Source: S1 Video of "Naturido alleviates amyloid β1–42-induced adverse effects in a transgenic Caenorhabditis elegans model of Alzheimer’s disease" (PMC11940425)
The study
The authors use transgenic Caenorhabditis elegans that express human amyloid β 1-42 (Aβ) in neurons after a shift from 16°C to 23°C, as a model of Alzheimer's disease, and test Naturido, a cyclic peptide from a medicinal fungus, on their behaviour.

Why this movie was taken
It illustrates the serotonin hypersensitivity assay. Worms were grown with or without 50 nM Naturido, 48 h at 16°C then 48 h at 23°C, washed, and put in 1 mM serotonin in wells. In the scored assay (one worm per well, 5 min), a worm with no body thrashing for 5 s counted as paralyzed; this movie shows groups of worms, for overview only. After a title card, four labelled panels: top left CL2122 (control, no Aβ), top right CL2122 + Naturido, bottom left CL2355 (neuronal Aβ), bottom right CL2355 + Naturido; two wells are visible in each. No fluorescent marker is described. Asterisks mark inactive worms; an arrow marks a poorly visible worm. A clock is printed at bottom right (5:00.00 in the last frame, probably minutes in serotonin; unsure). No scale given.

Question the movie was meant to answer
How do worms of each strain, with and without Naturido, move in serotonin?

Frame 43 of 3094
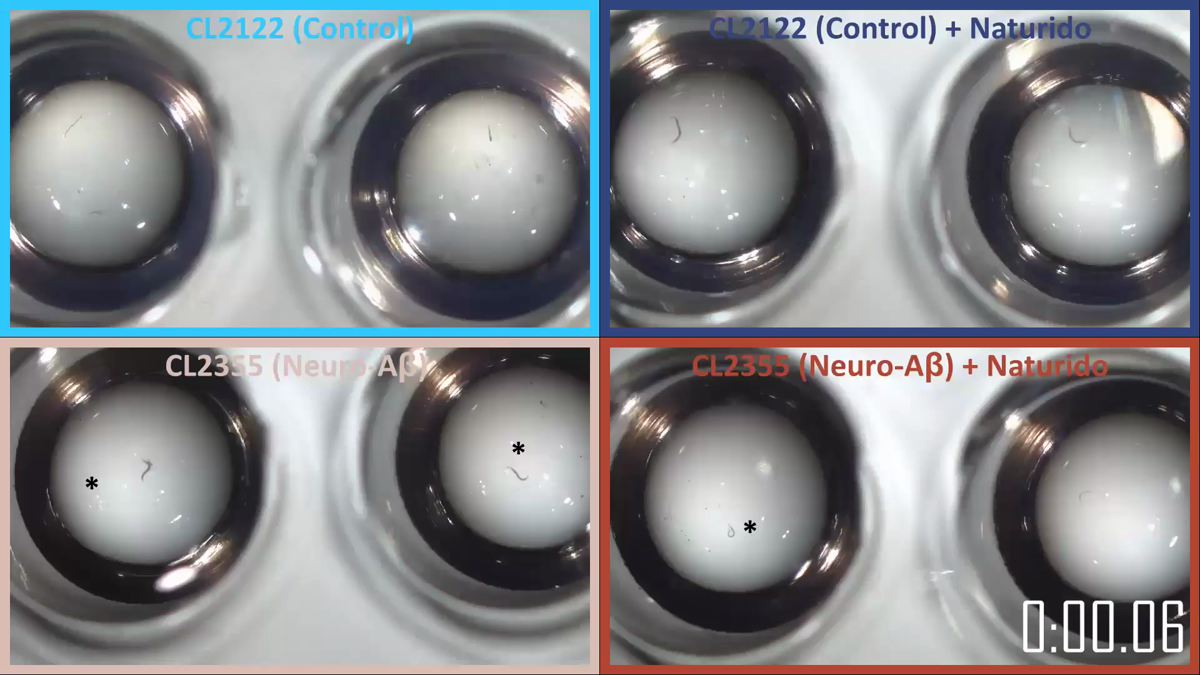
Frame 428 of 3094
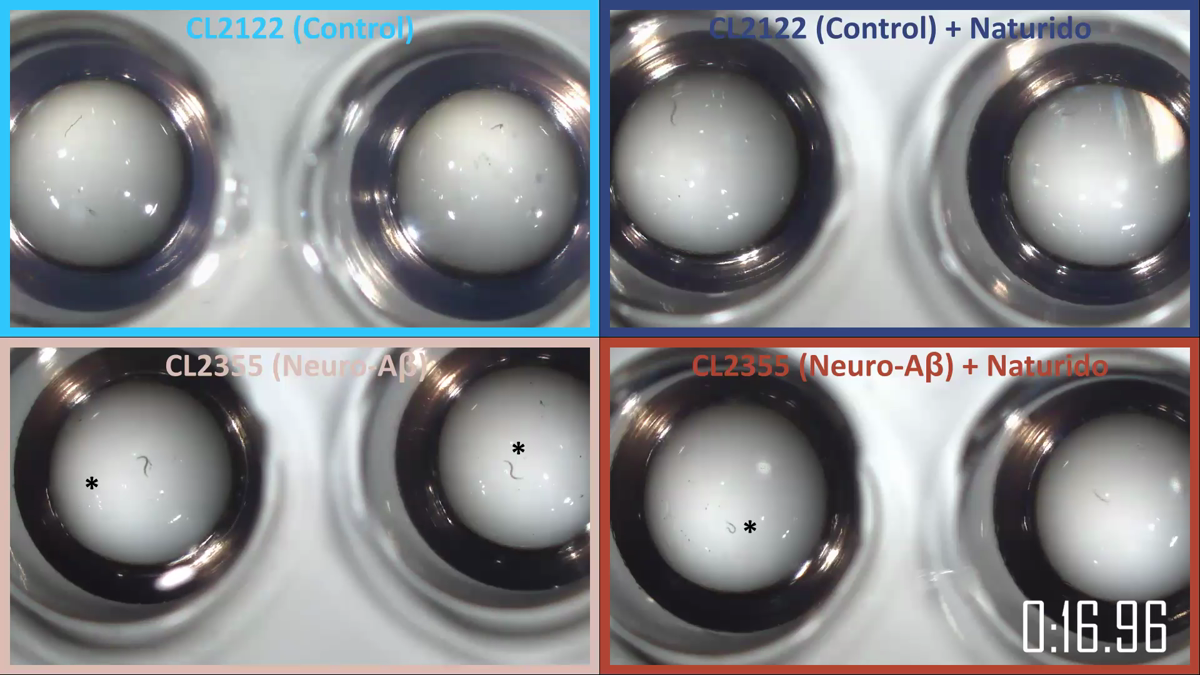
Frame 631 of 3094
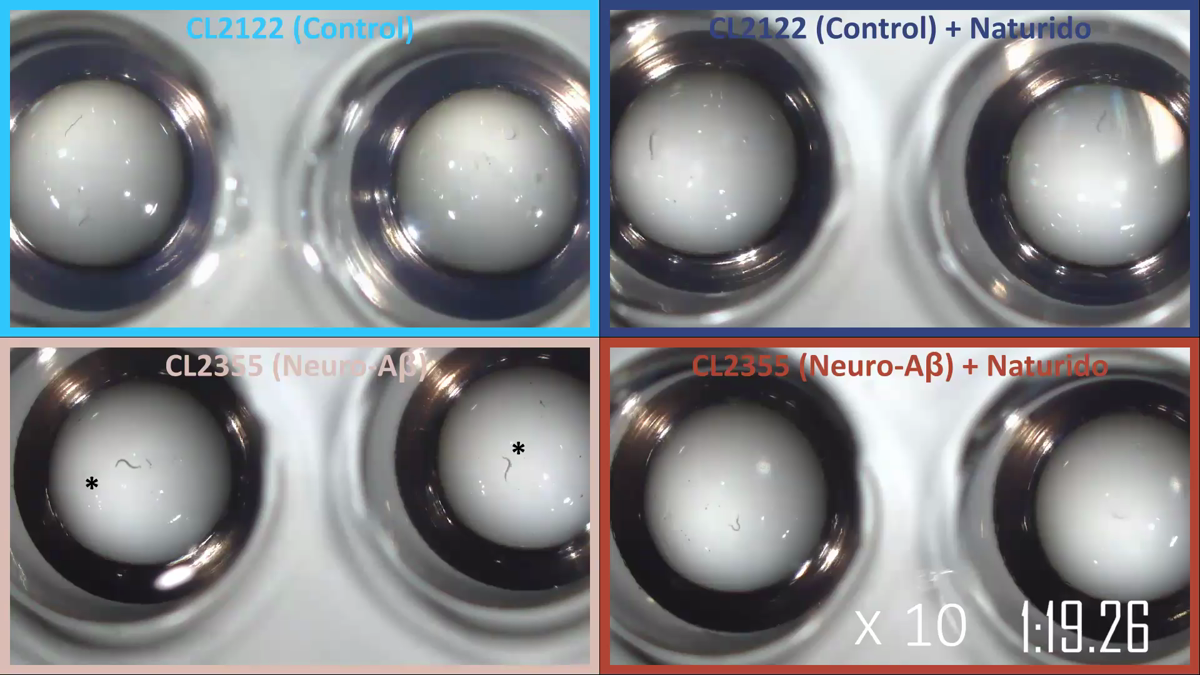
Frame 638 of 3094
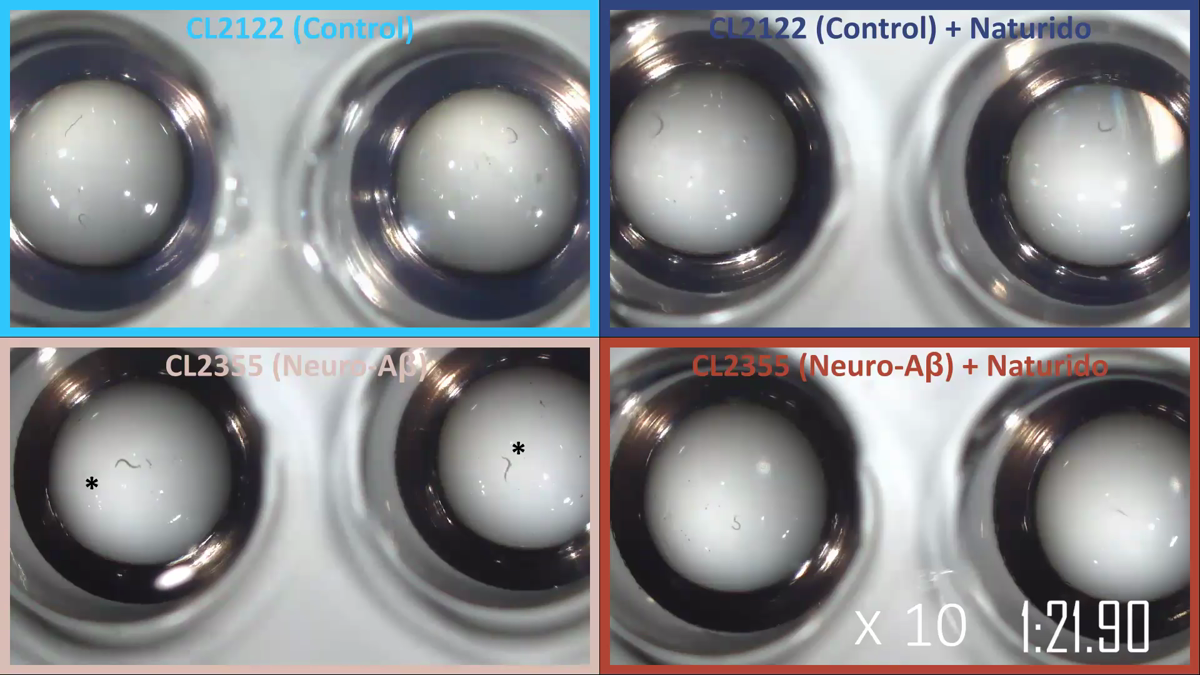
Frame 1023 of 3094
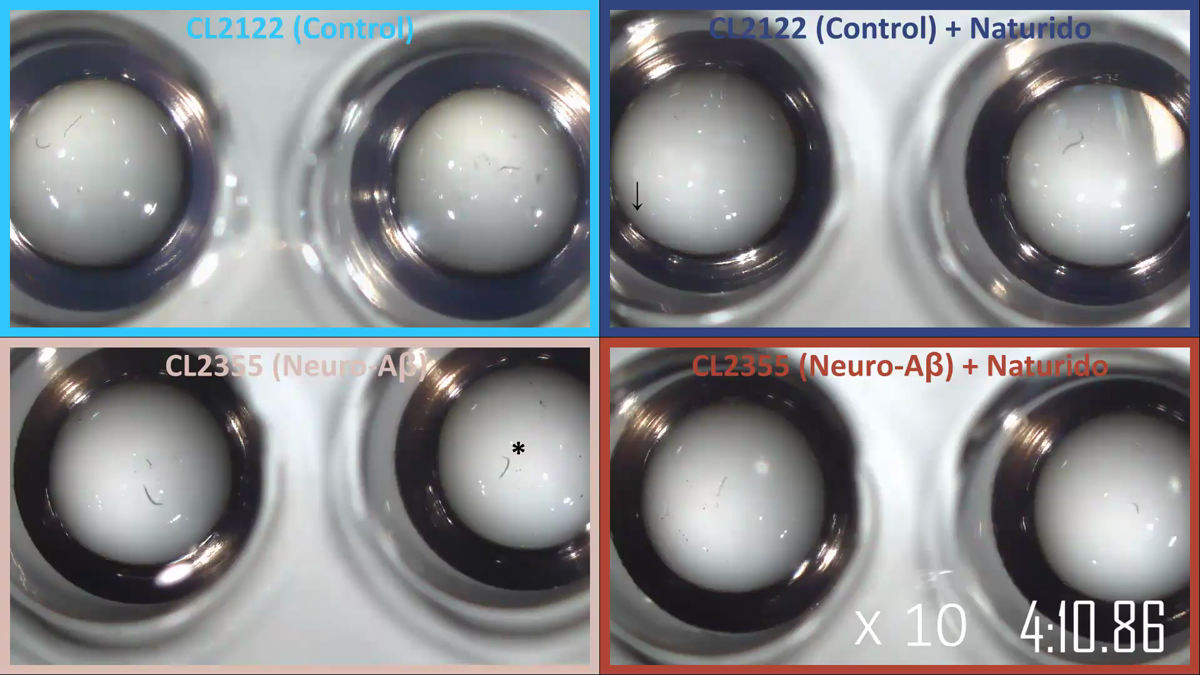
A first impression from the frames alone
Serotonin-associated stillness lapses and returns while the drug is present. Seen: the treated Aβ worm stays looped and marked inactive for about a minute, then opens and swims widely with no washout. The untreated Aβ worm is marked, unmarked and re-marked several times. Known: prolonged exogenous serotonin can be followed by recovery of motility. Inference: the circuit may switch between quiet and active states near a threshold, or adapt, rather than fall into steady paralysis. A 5 s criterion would then record a fluctuating state. Naturido could change how long pauses last rather than whether a worm ever stops. Revival also occurs without Naturido, so recovery alone is not a drug effect.

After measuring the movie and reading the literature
One serotonin-stilled worm wakes while serotonin remains
In one recording, one serotonin-treated Alzheimer's-model worm that lay still for a minute slowly woke and was swimming strongly by five minutes, while one untreated worm kept stopping and making small slow moves; there was no serotonin-free control, and similar waking in the same serotonin dose has already been reported for normal worms.

The tests needed to name a cause are missing: no serotonin-free liquid control, no receptor mutants, no stated exposure before clock zero, and only four single Aβ worms. What follows is therefore a description first.

The paper scores each worm as thrashing or not within 5 s after 5 min in serotonin and plots only the percentage active. The first reader noticed that stillness is not always final.

That is true for 1 of 4 single Aβ worms. A Naturido-treated worm starts as a loop and is marked inactive until about 65 s. Its posture barely changes, although the loop slackens. It re-poses slowly from about 63 s, swims widely from about 195 s, and thrashes at roughly 2 Hz near 285 s. It is visible while still, so focus does not explain the change. The plate jolts at 84 s, after waking began but just before a larger movement.

A second worm, untreated, is marked in six spells, about half of the time. Between them it creeps and re-poses; its largest normal-speed movement is one slow opening of a C. Sampling of 2.7 s in the x10 stretch cannot exclude brief thrashes. The third worm stays marked, with early small bends; the fourth moves throughout.

Group wells do not settle the matter. Of the two treated Aβ wells, neither moved by the operator, one grows stiller and one livelier. The untreated Aβ plate was moved early; measured stillness dropped afterwards and then, in the readable left well, rose slightly above its first value. Apparent pauses in control+Naturido wells are worms lost from view.

My preferred reading, at about 45%, is reversible serotonin slowing that fades with the drug present, in a strain already slow without it. The nearest paper, PMC9471462, reports this in wild type at the same 1 mM dose, but with recovery only after about 20 min. That timing counts against a simple match. Recovery from washing and transfer, or arousal by handling, is the main rival at about 30%. Swim-rest alternation without serotonin is also known. Graded waking in one worm does not favour a sharp two-state switch, but cannot exclude it.

Nothing here shows that Naturido shortens pauses. What remains is a caution: for 1 of 2 untreated Aβ worms, the label depended on the moment of reading. Single-worm tracking from serotonin addition, beside a buffer-only control, would test it.

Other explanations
1. Recovery from washing, transfer or settling, or arousal by handling, unrelated to serotonin (about 30%). For: stillness is present at clock zero; the right treated group well is stiller in its first 4.5 s than later (0.21 to 0.01-0.02) without being moved; in the untreated panel measured stillness falls after the plate is moved (0.56 to 0.24-0.45, 0.84 to 0.21-0.40; image shift may contribute); a 1.5 px jolt precedes the revived worm's larger posture change. Against: waking began about 20 s before that jolt; the unmoved left treated group well grows stiller later.
2. Spontaneous swim-rest switching in liquid, known in wild type without serotonin (about 10%). For: repeated stops. Against: the stop-start worm is not seen to swim between stops.
3. Two-state circuit near a threshold, the first reader's idea (about 10%). For: repeated short movements. Against: graded waking in the 1 worm that revives, which is not marked again by 300 s; one such worm cannot decide it.
4. Imaging artefact (about 5% for the revival). It does explain control+Naturido 'pauses', but the revived worm is visible while still and thrashes at normal speed. The asterisk pattern of the untreated worm also reflects editors' choices about small movements.

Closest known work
Nearest: PMC9471462 (opened). Wild-type and mod-1 worms in 1 mM serotonin lose motility quickly, maximal at 15 min, then recover from about 20 min; wild type reaches about 90% by 60 min with serotonin still present; no recovery within 120 min above 1.5 mM. The authors suggest reuptake, degradation, desensitization or adaptation. Same: dose, liquid, recovery with drug present. Differs: population activity, water, wild type/mod-1, much slower, no single-worm pauses. Left as new: only single-worm examples in the Aβ strain with earlier timing, 1 of 4 reviving, without a buffer control.
PMC2834598 (opened): wild type alternates swimming and minutes-long rest in liquid without serotonin; hours-long assay, no drug.
PMC7252333 (opened): paralysis time course at 10 mM serotonin, scored every 5 min; stiff or partial movement counts as not moving.
PMC4082091 (opened): CL2355 crawls slower than wild type; a word search for pauses returned nothing on them.
PMC4960250 (opened): names 5-HT sensitivity of CL2355; the passage returned has no time course.
PMC2714043 (opened): serotonin and aldicarb in a muscle-Aβ strain (CL2006); different assay.

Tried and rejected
My earlier statement that group wells grow stiller was too broad: counting the first 4.5 s, the 4 Aβ group wells give one clear rise (treated left), one fall (treated right), one interrupted by plate movement with only a small rise from its first value (untreated left) and one unreliable (untreated right). Whole-well frame differencing as a pause detector was rejected: glare, plate shifts and worms leaving focus give false values. A first asterisk detector at wrong coordinates was replaced. The small-box mask measure was too diluted by static specks to set a threshold. The still-fraction is unreliable in control left (0.14, then about 0.4 with visibly moving worms, probably well-edge shading after the move) and Aβ right (large change in detected area). Control+Naturido 'pauses' were rejected as visibility loss. Following individuals in groups was not possible.

